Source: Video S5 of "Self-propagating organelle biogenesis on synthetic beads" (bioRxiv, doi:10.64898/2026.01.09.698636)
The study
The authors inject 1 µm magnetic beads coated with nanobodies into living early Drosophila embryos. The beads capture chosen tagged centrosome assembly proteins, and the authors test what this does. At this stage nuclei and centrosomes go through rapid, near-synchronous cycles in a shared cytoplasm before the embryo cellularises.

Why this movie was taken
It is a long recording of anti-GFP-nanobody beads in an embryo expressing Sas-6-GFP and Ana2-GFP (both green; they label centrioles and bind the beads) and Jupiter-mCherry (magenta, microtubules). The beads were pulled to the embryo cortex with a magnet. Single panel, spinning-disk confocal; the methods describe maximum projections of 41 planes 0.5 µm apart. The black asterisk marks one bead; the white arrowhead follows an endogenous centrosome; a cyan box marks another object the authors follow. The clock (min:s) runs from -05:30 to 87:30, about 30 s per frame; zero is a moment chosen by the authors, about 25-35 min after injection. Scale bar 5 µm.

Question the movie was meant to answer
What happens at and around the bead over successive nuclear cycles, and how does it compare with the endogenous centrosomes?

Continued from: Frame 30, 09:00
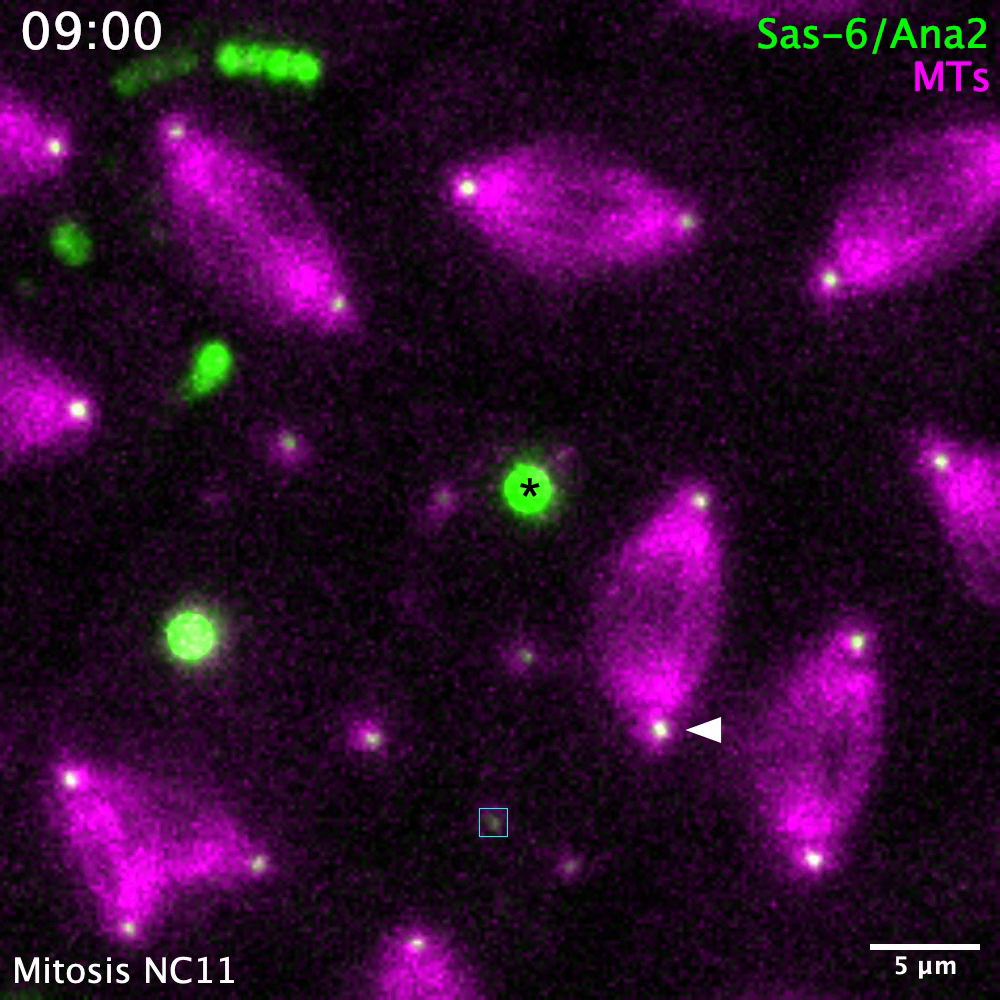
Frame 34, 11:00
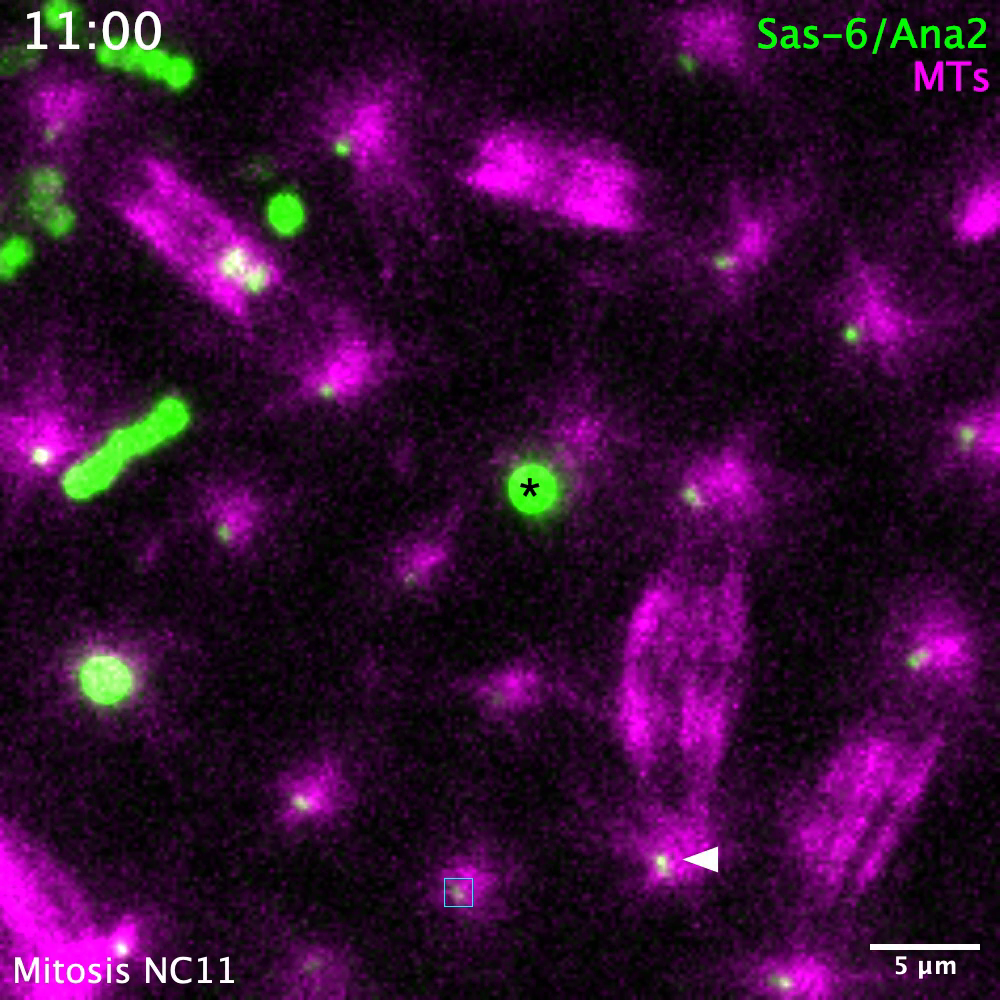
The embryo leaves metaphase and completes most of anaphase, and the free organisers re-form their asters with it. The arrowed spindle stretches slowly from about 10.6 to 13 µm by 10:30, its microtubules then spanning the middle. Within the next 30 s its poles reach about 17 µm apart, and only midzone bundles remain dense. This repeats NC10, probably driven by falling Cdk1 activity.

The Sas-6/Ana2 bodies kept small asters through metaphase. By 11:00 several, including the nearly extinguished boxed one, carry broader asters, and a diffuse patch returns beside the asterisked bead. The boxed body therefore persisted but was suppressed in mitosis, arguing against permanent loss of nucleating capacity. Asters lie to the same side of most dots, which probably reflects motion between channels, not polarity.

The tripolar spindle fills in between its poles by 10:30. At 11:00 its visible part, with one pole probably still the bead-derived body, remains dense and attached while neighbours disassemble. Chromosome-attachment errors might be delaying anaphase, but most of it is out of view.

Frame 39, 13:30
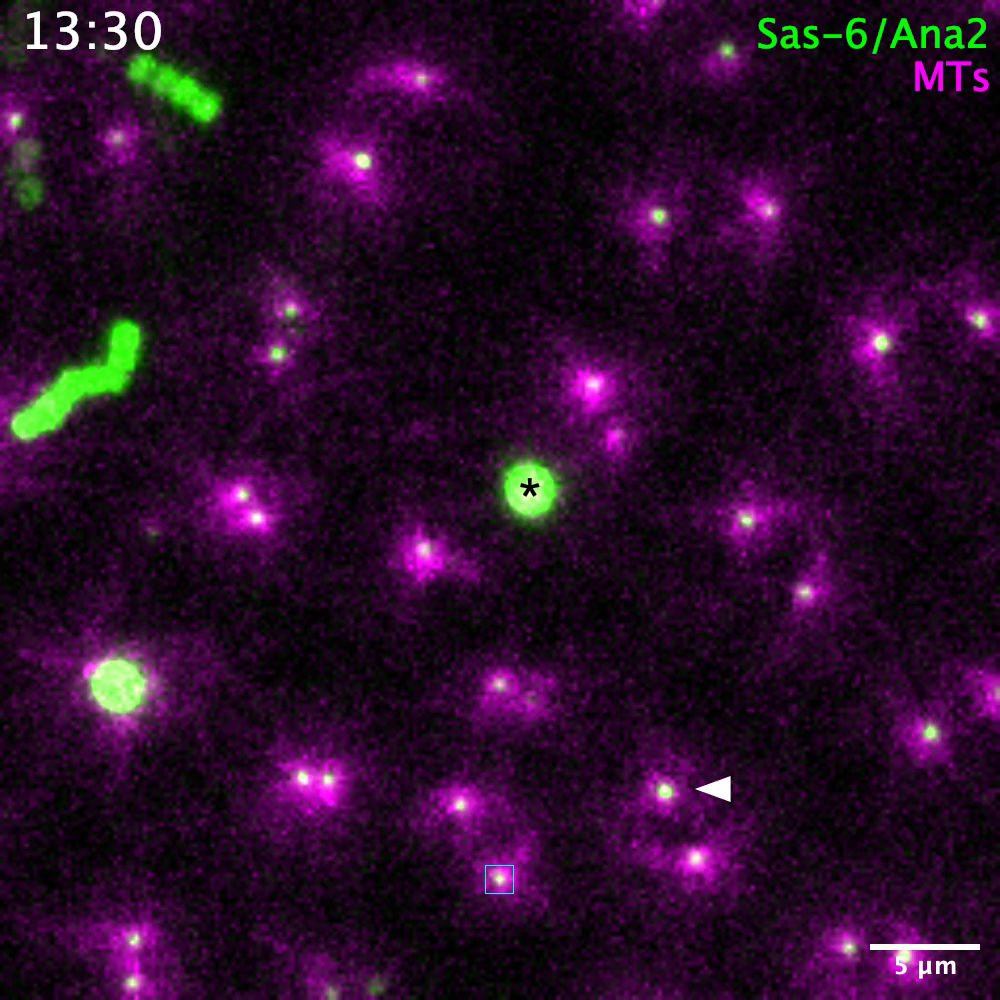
The embryo leaves NC11 mitosis, and several bead-derived organisers now split together, as centrosomes do. The arrowed spindle's midzone contracts by 11:30, thins to a curved remnant by 12:30 and is gone by 13:00, probably as its antiparallel bundles disassemble. Meanwhile the arrowed centrosome resolves into two Sas-6/Ana2 dots by 12:00, and these part to about 3.4 µm, each with its own aster.

The boxed body divides again at this second exit: two dots are clear by 12:30 and lie about 3.8 µm apart by 13:30. At least two other free bodies become pairs, still only 1.2-1.3 µm apart. Such synchronous splitting suggests they held engaged centriole pairs, so they had probably duplicated and then disengaged at mitotic exit. This makes genuine centrioles more likely than passive protein clumps, though not their origin on the bead.

The asterisked bead's neighbouring patch moves off and becomes two unequal foci, about 5.6 and 4.5 µm from its centre, probably another release. The unmarked active bead, now the only other single bead in view, keeps a broadening halo, while most chains remain inactive.

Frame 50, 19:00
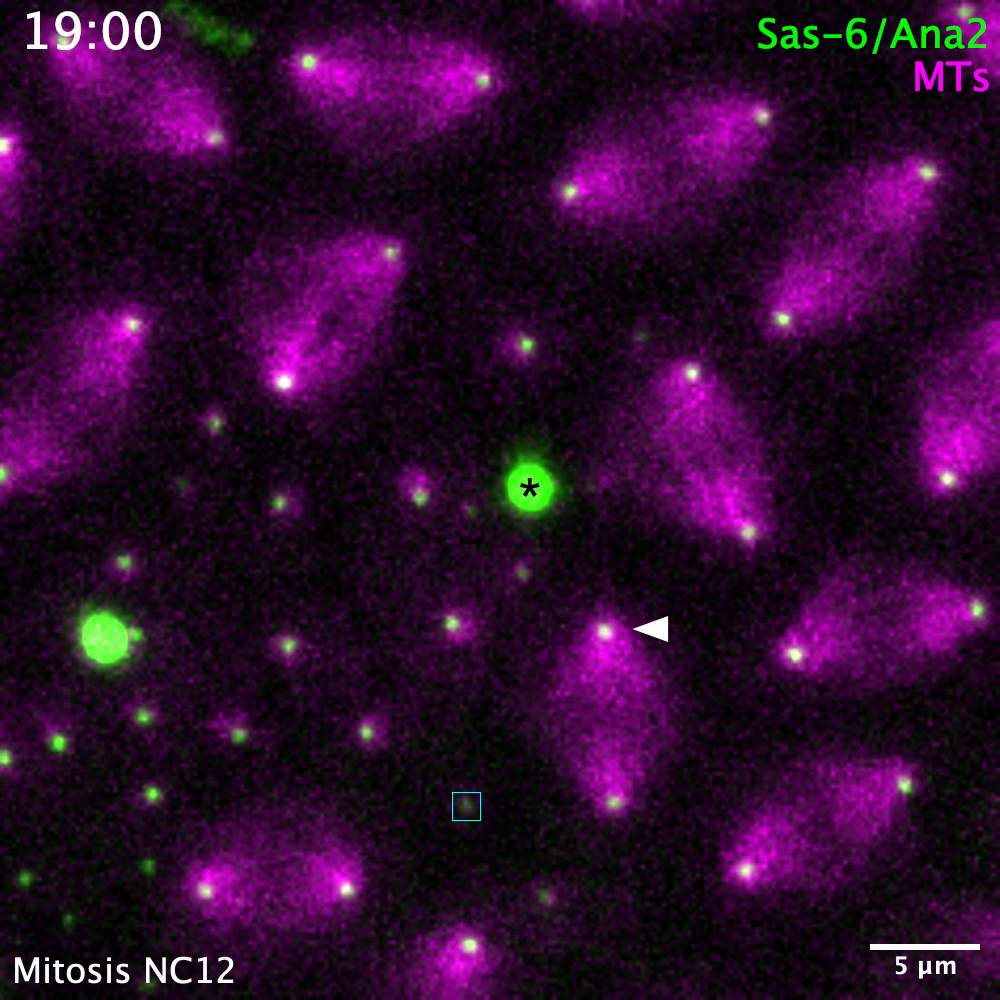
The embryo completes NC12 interphase and builds bipolar spindles at nuclei, while the bead-derived centriole-like bodies lose most of their asters. The arrowed centrosome and its sister part from 3.4 to about 7.4 µm by 18:00, on opposite sides of a nucleus with faint Jupiter haze. By 19:00 dense half-spindles fill that space, probably because the nuclear envelope has opened.

Bead release recurs in interphase. The single bead's halo collapses by 15:30 into three nearby Sas-6/Ana2 dots, two of them about 3-4 µm away by 19:00. Other dots, rich in Sas-6/Ana2 but with few microtubules, drift in past this bead from outside the field, so the growing crowd has more than one source, probably including unseen beads.

One split pair separates from 1.2 to about 5 µm, yet no spindle forms between its members. Paired organisers alone are evidently insufficient here; chromatin is probably needed.

Splitting is not always equal. The boxed dot and its aster fade sharply between 15:30 and 16:30 while its sister stays bright, and partners near the asterisked bead also dim. They may be losing cartwheel proteins or pericentriolar material, though sinking out of the imaged depth is possible.

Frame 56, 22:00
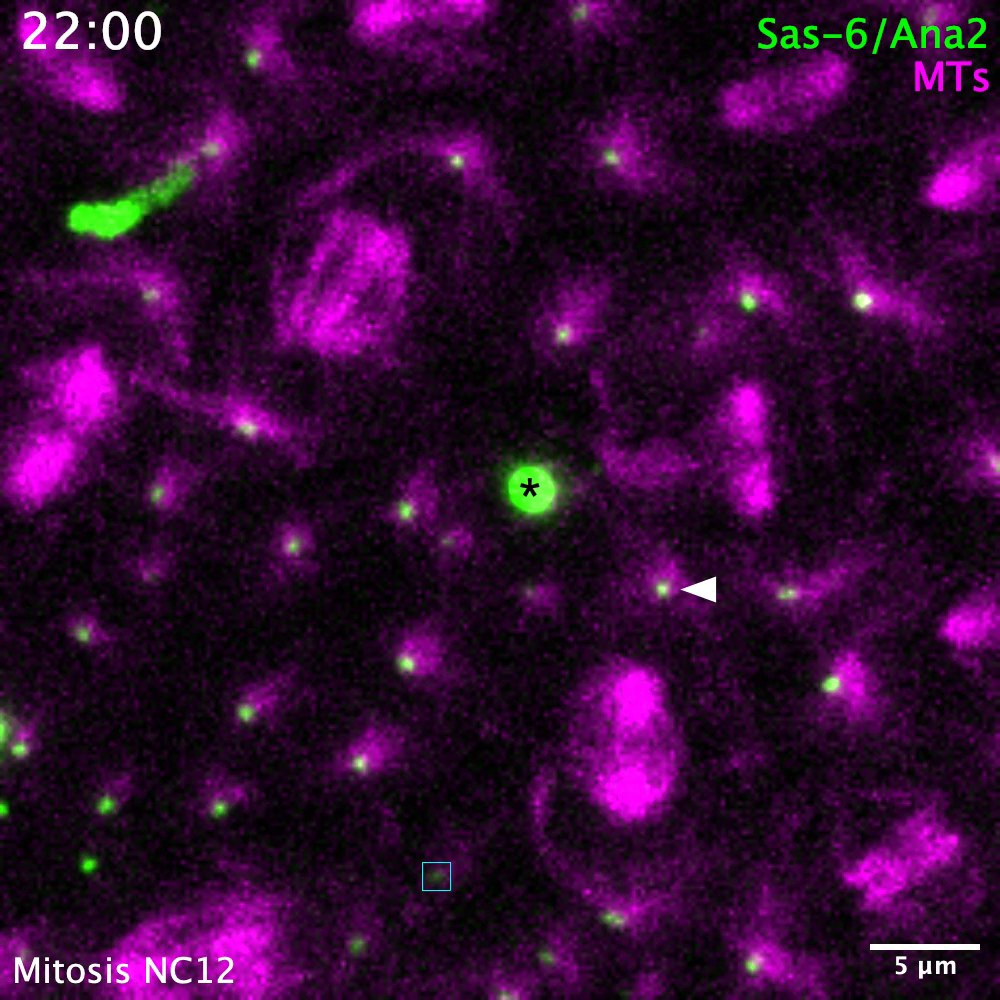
The embryo completes NC12 metaphase and most of anaphase, with mitotic exit crossing the field as a wave. The arrowed spindle lengthens from about 8 to 11.5 µm by 21:00, then to about 15 µm in 30 s. At 21:30 several spindles on its far side from the single bead are already reduced to midzones, while those on the bead's side are still intact. Spreading Cdk1 inactivation probably sets this order. By 22:00 polar asters arc around dark spaces, probably reforming nuclei.

The free Sas-6/Ana2 bodies away from nuclei build no spindles throughout metaphase, strengthening the case that chromatin is needed. Most regain broader asters by 22:00, repeating NC11. The boxed dot stays faint with no clear aster, and the asterisked bead regains at most a faint cap.

Beside that bead, a spindle bulges sideways toward a faint dot, where a microtubule tuft remains at exit. A second faint dot stays close to the same spindle's upper pole through metaphase and carries a small focus at 22:00. These may be weakly captured bodies, but the spindle keeps two dominant poles and anaphase shows no obvious delay.

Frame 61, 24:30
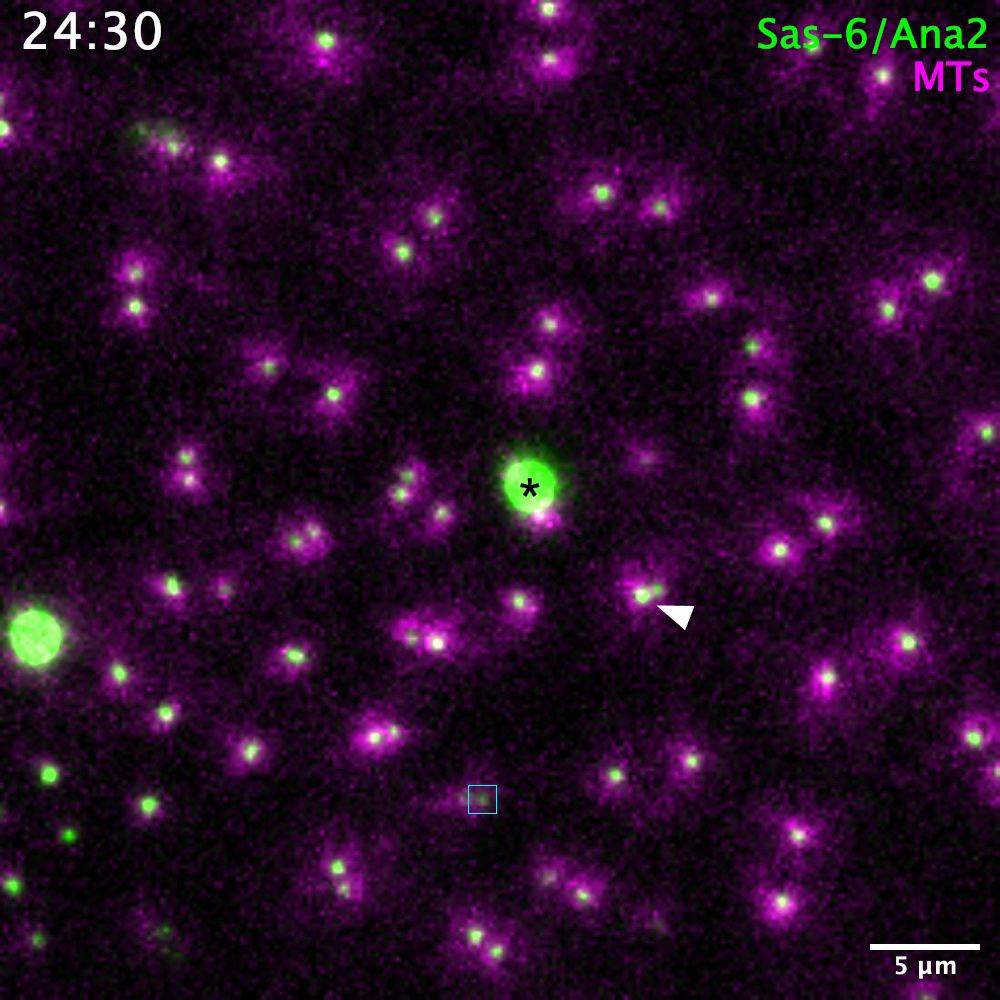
The embryo exits NC12 mitosis into NC13 interphase, and the bead-derived bodies split again. The last spindle remnants are gone by 23:30, leaving compact asters. Endogenous centrosomes begin resolving into Sas-6/Ana2 pairs around 23:00, and by 24:30 many are 1.5-3.3 µm apart, though the arrowed one lags at about 0.7 µm.

At least four free bodies, clustered away from the former spindles, follow about 30-60 s later and reach only about 0.9-1.1 µm. Splitting in successive cycles suggests that they can duplicate repeatedly as centrioles do, without a nucleus. Their smaller asters, or the missing nuclear surface, probably give motors less to pull on. Some dots farther out carry almost no microtubules, so Sas-6/Ana2 content and nucleation remain separable.

The asterisked bead regains a microtubule cap from about 23:30, focused by 24:30, so another release may follow. The boxed body is still faint with weak microtubules, but by 24:30 a second faint dot shows beside it, so even a Sas-6/Ana2-poor body may be splitting.

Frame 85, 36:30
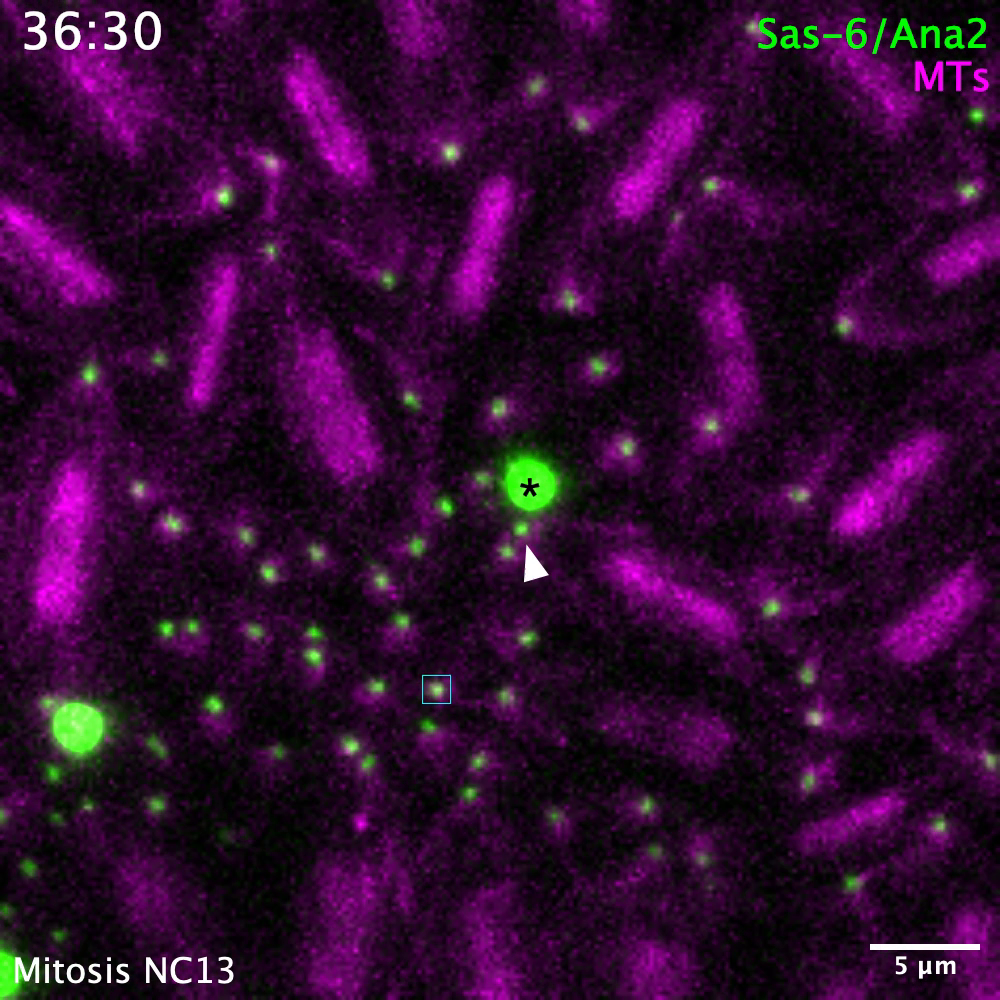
The embryo completes NC13 interphase and reaches late anaphase, while a crowd of bead-derived bodies multiplies, mostly without building spindles. The arrowed centrosome and its sister part to about 4 µm by 28:00 and 6.5 µm by 32:30. Spindles are full by 34:30 and mostly midzone bundles by 36:30, about 14 min after the last anaphase against 11 min before, consistent with the known slowing of late syncytial cycles.

The free bodies fill a nucleus-free patch between the beads, lose almost all microtubules by 34:30 and regain small asters at exit, so they probably follow cytoplasmic cell-cycle signals rather than local nuclei.

One nucleus near the asterisked bead is an exception, ringed by four Sas-6/Ana2 dots, one faint. Microtubules reach all four at 33:00, making a multipolar spindle; by 36:00 it is drawn into one axis, then one midzone. Two of the dots probably descend from the faint body beside a pole of the previous spindle. Near chromatin such bodies can thus join as poles, as overexpressed Sas-6/Ana2 particles do (PMC7328145), and extra poles may be clustered. A spindle nearer the single bead is still broad at 36:30, perhaps delayed.

The asterisked bead's cap becomes a dot at its edge by 26:30. The boxed dot and its partner brighten together and part from 0.9 to 3.9 µm by 27:00, so they probably gained cartwheel protein, though rising into the imaged depth is possible.

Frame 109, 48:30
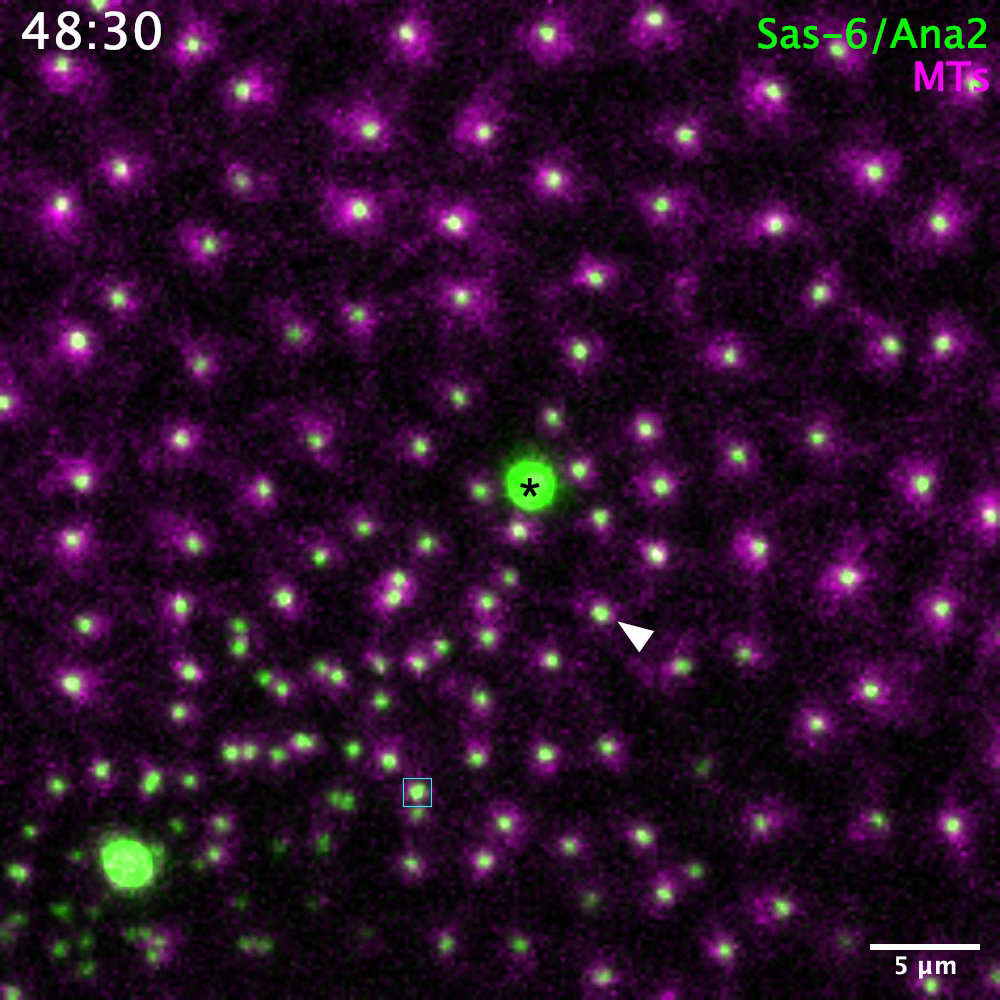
The embryo exits NC13 mitosis and settles into what is probably the long NC14 interphase, when in normal embryos mitosis stops for about an hour and cellularisation begins. All spindles are gone by 38:30, so any delay in the broad one was brief. Endogenous centrosomes are already Sas-6/Ana2 pairs by then, and by 44:30 most have parted into an even array, probably spread around daughter nuclei. Their Jupiter-labelled asters stay compact to 48:30, 12 min after anaphase, a point at which NC13 already had full spindles; low Cdk1 activity probably explains this.

The bead-derived bodies split once more, supporting repeated duplication. A second dot lies about 1 µm from the boxed one by 42:30, the fourth mitotic exit in a row at which this lineage has split. Many pairs are still only 0.8-1 µm apart at 48:30, so they part slowly; weak asters or the missing nuclear surface remain likely reasons. Dots nearest the single bead carry almost no microtubules, while those bordering the nuclear array are hard to tell from endogenous centrosomes.

